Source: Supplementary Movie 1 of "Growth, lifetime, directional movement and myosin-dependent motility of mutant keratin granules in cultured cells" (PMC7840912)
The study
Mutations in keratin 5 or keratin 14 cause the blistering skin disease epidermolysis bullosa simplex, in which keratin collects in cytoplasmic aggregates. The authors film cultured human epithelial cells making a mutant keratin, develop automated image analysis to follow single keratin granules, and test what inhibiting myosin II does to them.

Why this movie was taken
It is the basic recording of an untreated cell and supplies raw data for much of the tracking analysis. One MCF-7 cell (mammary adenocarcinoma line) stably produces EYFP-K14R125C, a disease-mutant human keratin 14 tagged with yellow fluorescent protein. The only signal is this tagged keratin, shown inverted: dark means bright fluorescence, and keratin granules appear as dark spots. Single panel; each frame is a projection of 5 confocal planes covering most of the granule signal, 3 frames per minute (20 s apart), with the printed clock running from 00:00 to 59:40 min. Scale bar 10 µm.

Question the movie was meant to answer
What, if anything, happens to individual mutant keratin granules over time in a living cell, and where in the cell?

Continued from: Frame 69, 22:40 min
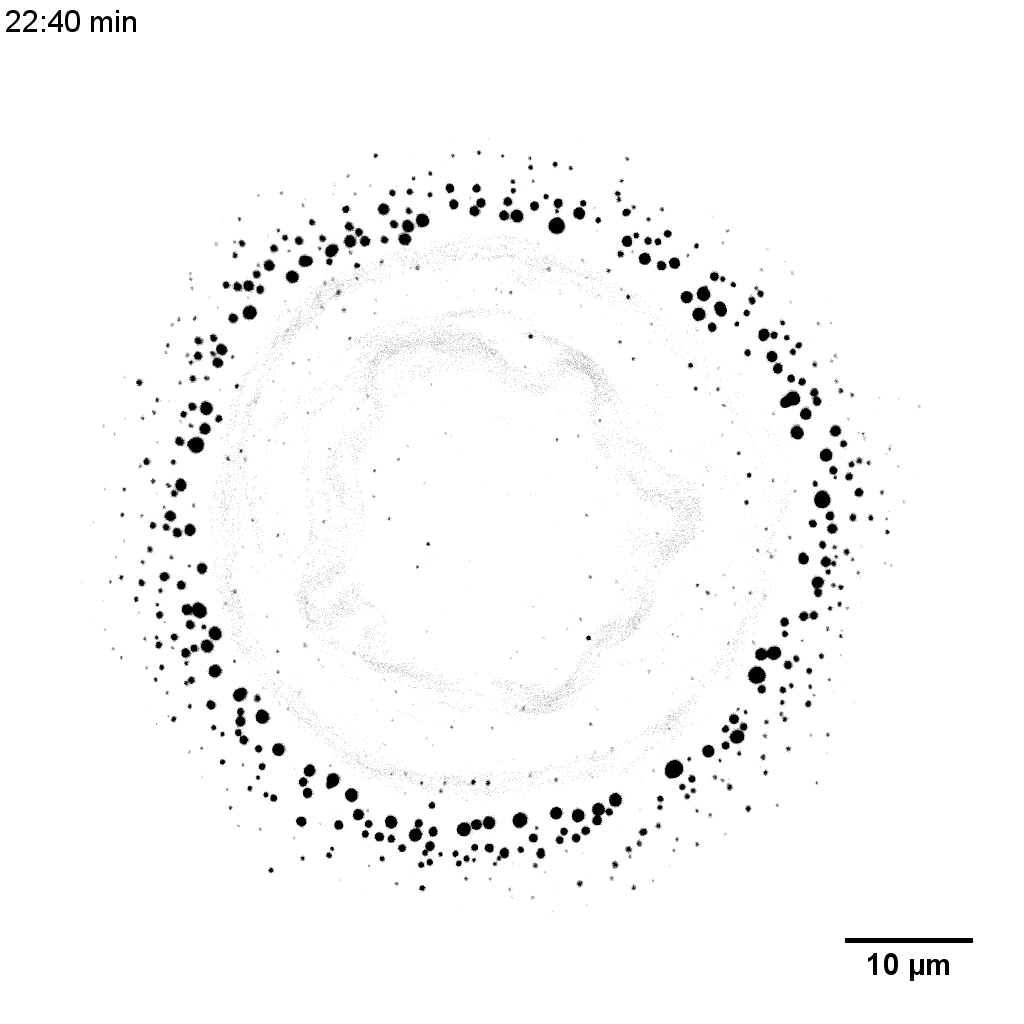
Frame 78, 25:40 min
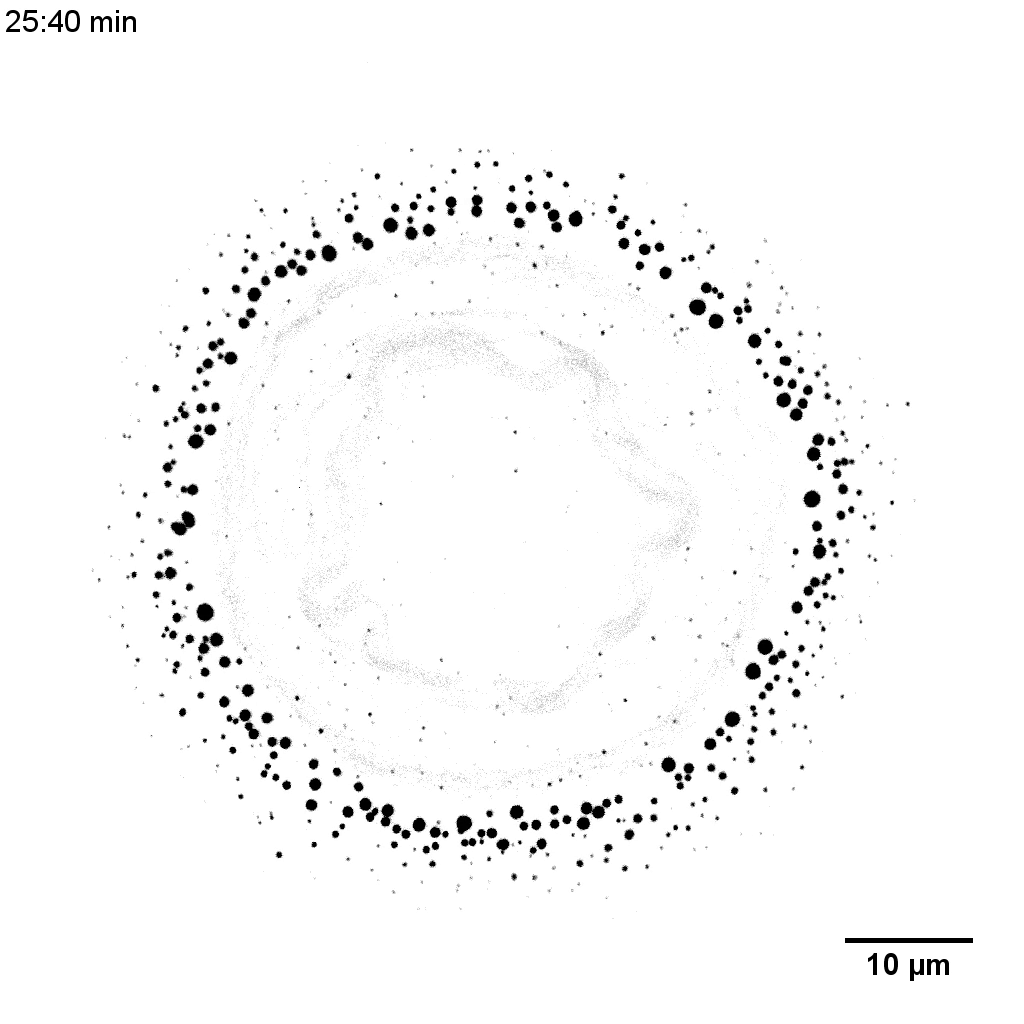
The cell can build a granule by serial fusion. On the lower left flank, a touching pair merges by about 23:20 and rounds up, then seems to take in a small neighbour around 24:40. The resulting body, about 1.3 µm across, moves roughly 0.7 µm inward without visible loss.

The large body on the lower right that looked stable at 22:40 is now smaller and has hardly moved, so dissolution there followed fusion after a delay. Nearby, another close pair merges, while on the right flank a large granule moves almost 1 µm inward and keeps its size.

At the lower left of the ring, several adjacent granules shrink together as they move inward, one from about 1 µm to half that width. Granules in neighbouring sectors stay large, so focus drift across the whole cell is unlikely. The trigger may therefore act over a patch of cytoplasm a few micrometres long, for example through local kinase activity, rather than strictly granule by granule. Alternatively, these neighbours may simply have arrived at about the same time.

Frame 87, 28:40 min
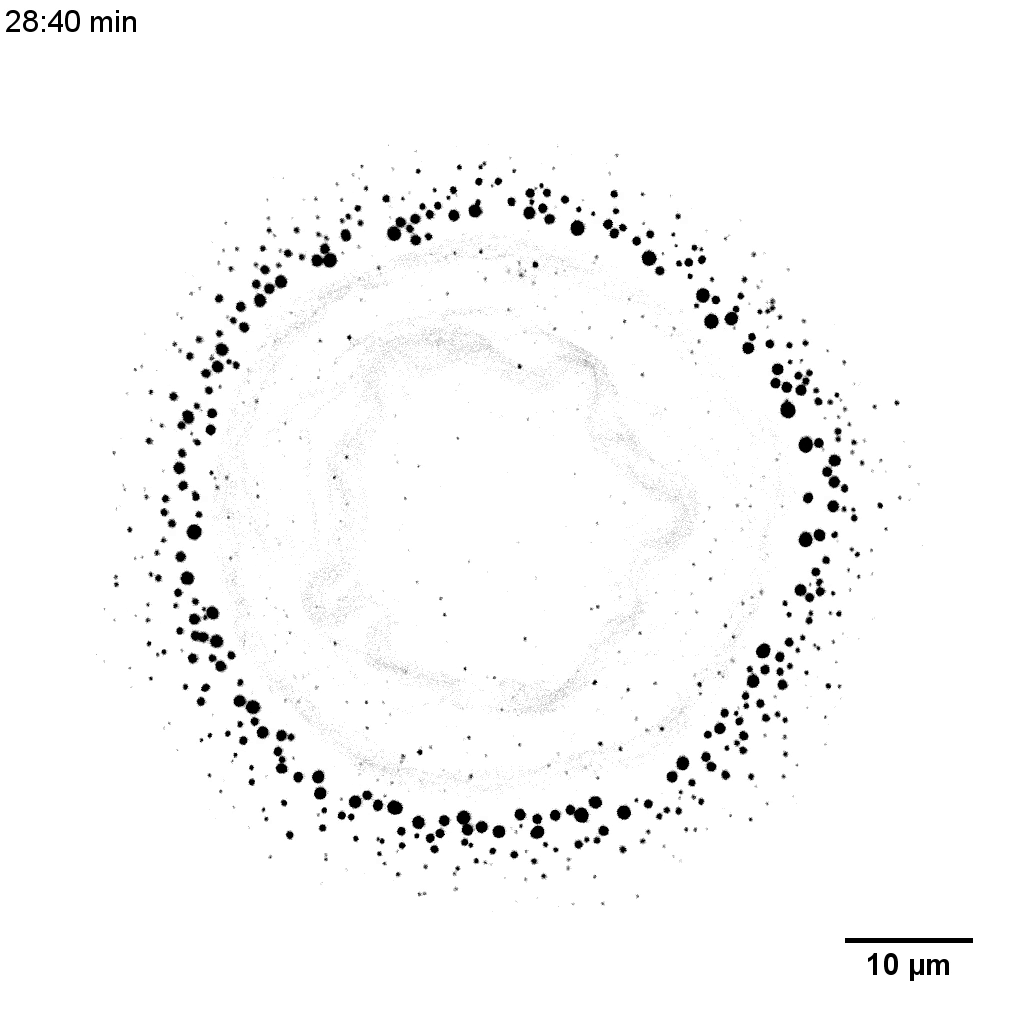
The largest fusion product gains no lasting protection: the serially built granule on the lower left flank keeps its size until about 26:40, then shrinks while creeping only about 0.5 µm inward. Just below it, a close pair merges by 26:40, rounds up by 27:20 and is already smaller at 28:40. The older and newer bodies thus lose keratin together, which fits a local patch of disassembly activity slightly better than a fixed time since fusion.

Higher on the left flank, an apparently touching pair does not fuse. The two separate by 26:40; one shrinks to a small spot while the other stays large and moves roughly 1 µm inward. They may have lain at different heights, since the projection merges planes.

On the right flank, a granule over 1 µm across shrinks almost in place while a pair a few micrometres away appears to consolidate into one large body, so assembly and loss still run in parallel.

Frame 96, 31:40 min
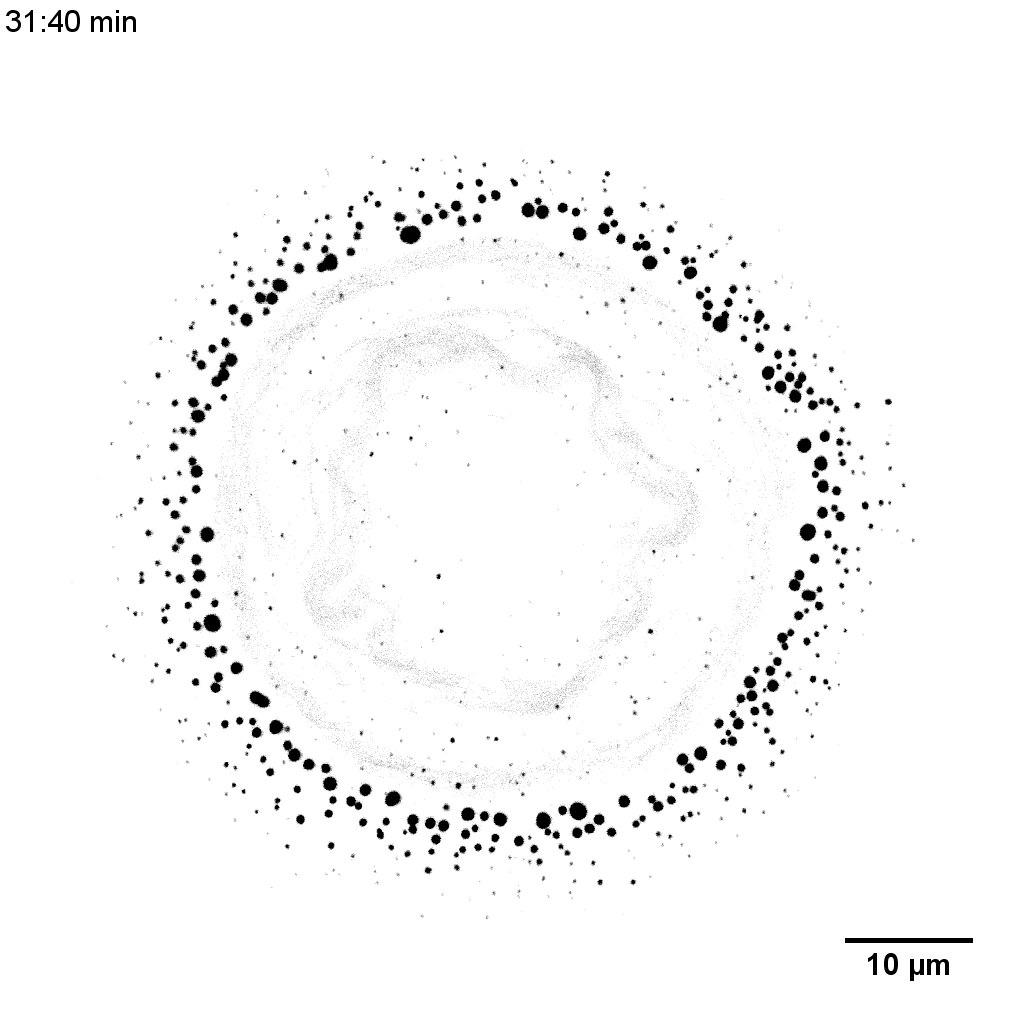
The cell shows that granules losing keratin can still make contact and start to join. At the lower left, two neighbouring large granules both shrink as they draw together, and by 31:40 they form one notched, still unrounded body, smaller than the fresh products nearby. A shrinking granule therefore probably keeps a cohesive, possibly liquid-like surface rather than breaking into solid pieces, although overlap in the projection could mimic contact.

Fusion elsewhere is still quick. On the left flank, a touching pair elongates by 30:00, rounds up to about 1.3 µm by 30:40 and changes little afterwards. Its neighbour above moves about 1 µm inward without obvious loss. At the bottom, another pair merges by 30:00 and rounds up.

Fusion is not required for a full life, however. On the lower right, a granule first resolved at the margin at 04:00, about 0.2 µm wide, had grown to about 1 µm with no visible merger; it shrinks and is lost at about 29:20, after some 25 min and 9 µm of inward travel. On the right flank, a granule 1.3 µm wide at the ring's inner side shrinks in place and is barely visible at 31:40. Loss in one stretch and growth a few micrometres away still favour locally controlled disassembly, with the ring maintained by outer arrivals.

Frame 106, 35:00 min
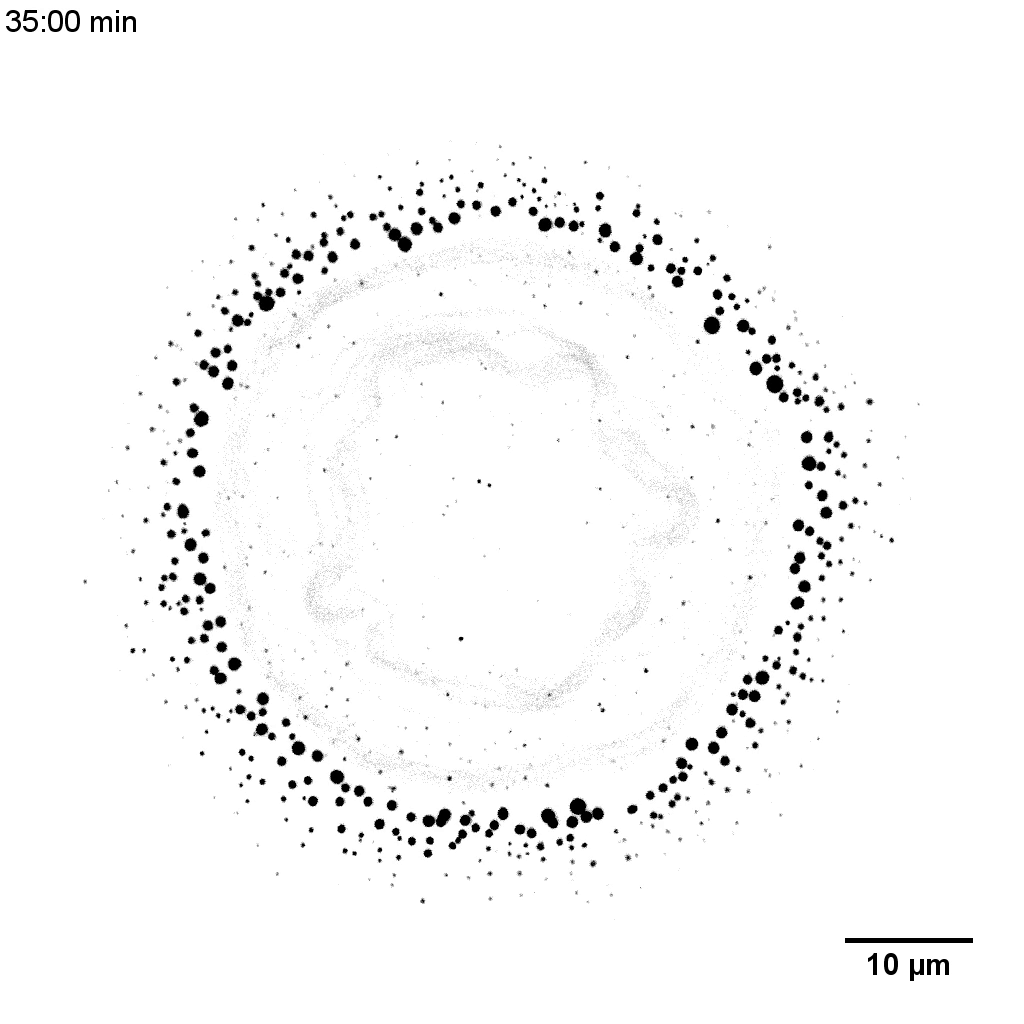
The cell repeats the build-and-dissolve sequence on one flank, with all its stages only a few micrometres apart. In the crowded right-hand part of the ring, touching granules merge between 33:20 and 34:00 and round up by 34:20 into a body about 1.3 µm across. Just below, a granule about 1 µm wide shrinks almost in place and is gone by 34:00, while its outer neighbour moves about 1 µm inward and keeps its size. Farther down, a larger granule shrinks steadily as it drifts inward by less than 1 µm.

The stable fusion product on the left flank has now also begun to lose keratin, and the large granule above it has shrunk almost in place. Fusion therefore seems to delay complete loss mainly by providing more material to dissolve.

The notched pair at the lower left is now one round body. This supports fusion of two dissolving granules, although loss of one partner is not excluded.

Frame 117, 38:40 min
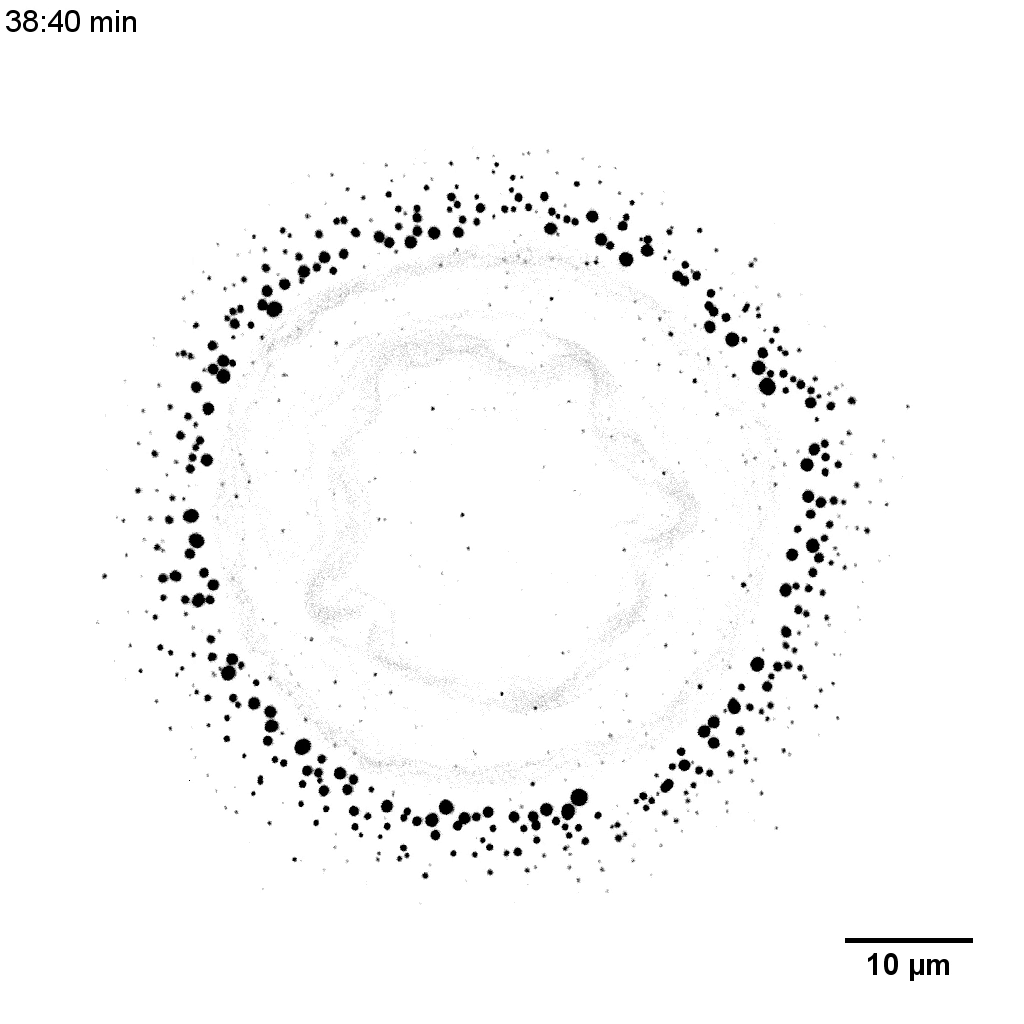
The cell runs fusion, delay and loss side by side at the lower edge, so neighbouring granules within a few micrometres are not synchronised. One close pair merges by 35:40, then shrinks clearly by 38:40. The largest body there appears to take in a touching neighbour by about 36:20, rounds up and moves roughly 0.7 µm inward without obvious loss, while a small granule just beside it dwindles to a speck. Ripening could explain that last contrast, but the large body does not visibly grow, and large granules dissolve elsewhere.

On the left flank, a granule just over 1 µm wide shrinks almost in place and is gone by about 38:00, with an outer granule moving in beside it. Farther down the same flank, a touching pair fuses between 36:20 and 37:20. On the upper right, another very large granule shrinks in place as its outer neighbour advances more than 1 µm. Disassembly therefore probably starts granule by granule within the turnover zone, perhaps through local keratin modification, and continued arrivals keep the ring stocked.

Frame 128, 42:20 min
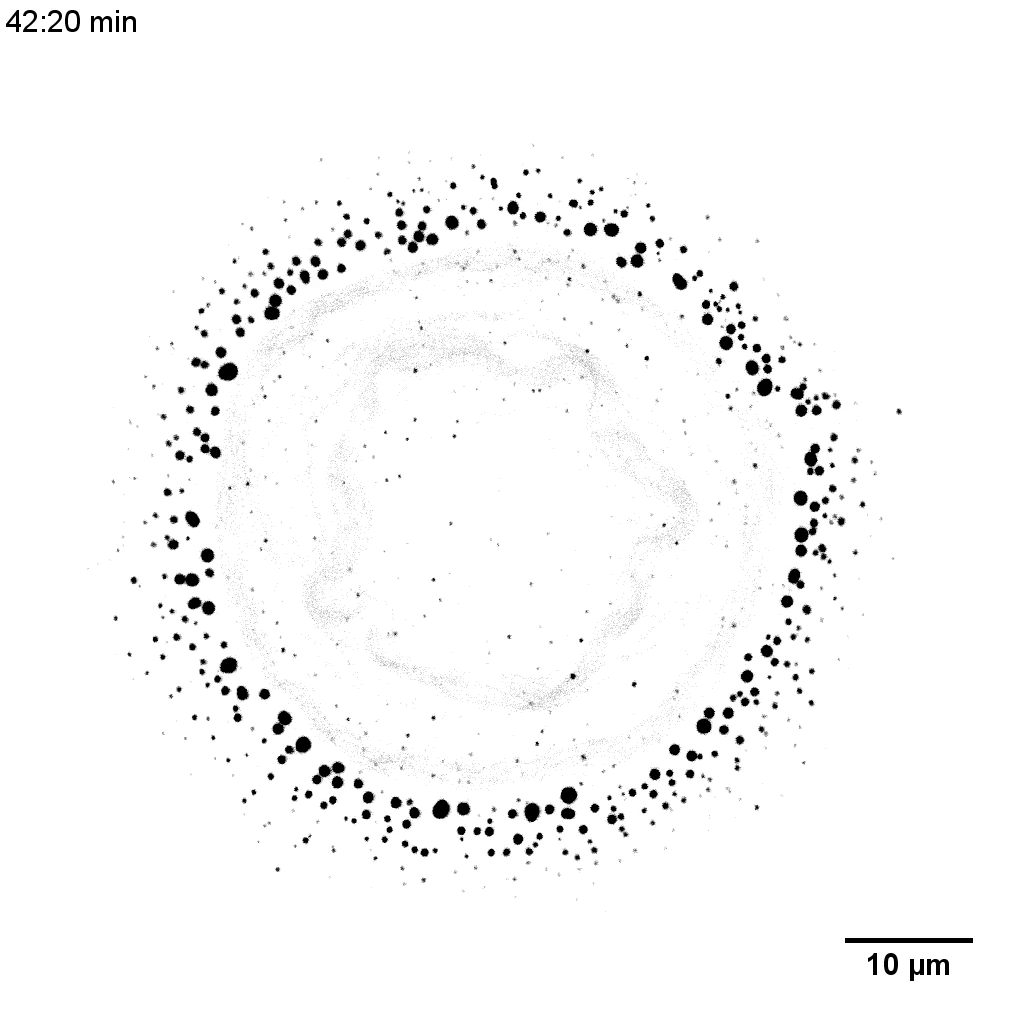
The cell keeps its largest granules supplied by fusion while they are already giving up keratin, so a granule's size reflects the balance of gain and loss. At the lower edge, the largest body and the big granule just outside it join by 40:00, and the product, about 1.6 µm wide, rounds up over roughly the next minute. By 42:20 it is clearly smaller, about 1.3 µm across, so the added material is already being lost. Rounding over about a minute suggests a very viscous fluid rather than a rigid solid.

On the left flank, a large granule shrinks after about 40:40, then appears to join its outer neighbour at 42:20, which would partly refill it. An outer arrival can thus probably prolong a dissolving granule's life. Higher up, a close trio consolidates by about 40:40 into one body roughly 1.4 µm wide, with no obvious loss yet.

Small granules still fill the margin and granules still arrive, but the ring does not stay put: its mean radius has slipped from about 25.5 µm at the start to 23.9 µm, and the outermost granules have drawn in too. Supply keeps replacing loss while the whole zone creeps inward, perhaps because the cell edge, which is unlabelled, is slowly retracting.

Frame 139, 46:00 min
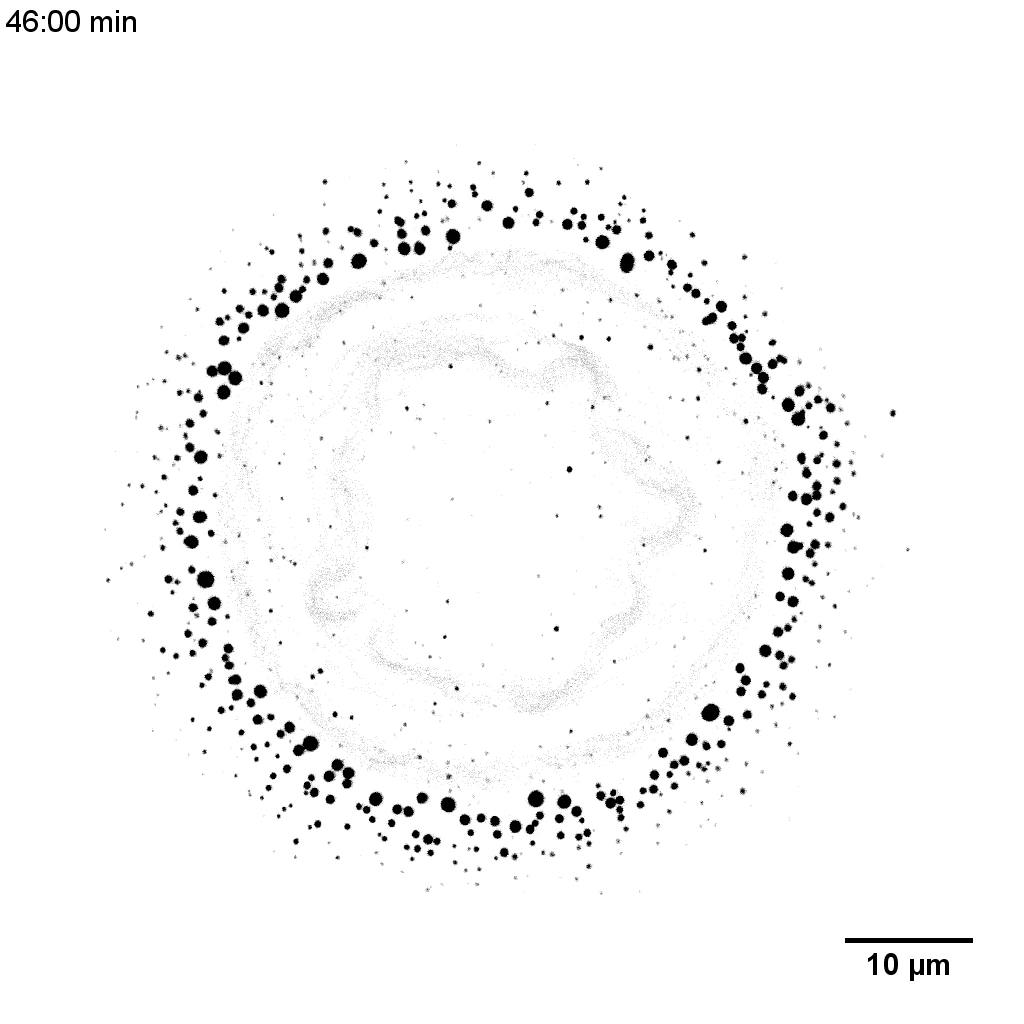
The cell carries its large granules inward and then slows them where they dissolve, and size does not seem to be the brake. On the left flank, a touching pair elongates into one body by 43:00, rounds up by about 44:00, and travels roughly 1 µm inward by 46:00 while still more than 1.3 µm across. A smaller granule on its inner side meanwhile shrinks almost in place and is a speck by about 45:00. Across the cell, granules now move inward at about 0.5 µm per minute at the margin, 0.3 in the ring and only 0.1 just inside it. Loss of attachment to the probable actin flow, or weaker flow further in, would explain this better than drag on a bulky granule.

The trio product higher on that flank shrinks to about 1 µm while moving less than 1 µm, so its reprieve lasted only a few minutes. The apparent joining seen on that flank at 42:20 was probably real, since the elongated body is round by 43:00.

Restocking continues: at the upper left, another pair merges by 44:40 and rounds up by 45:20.

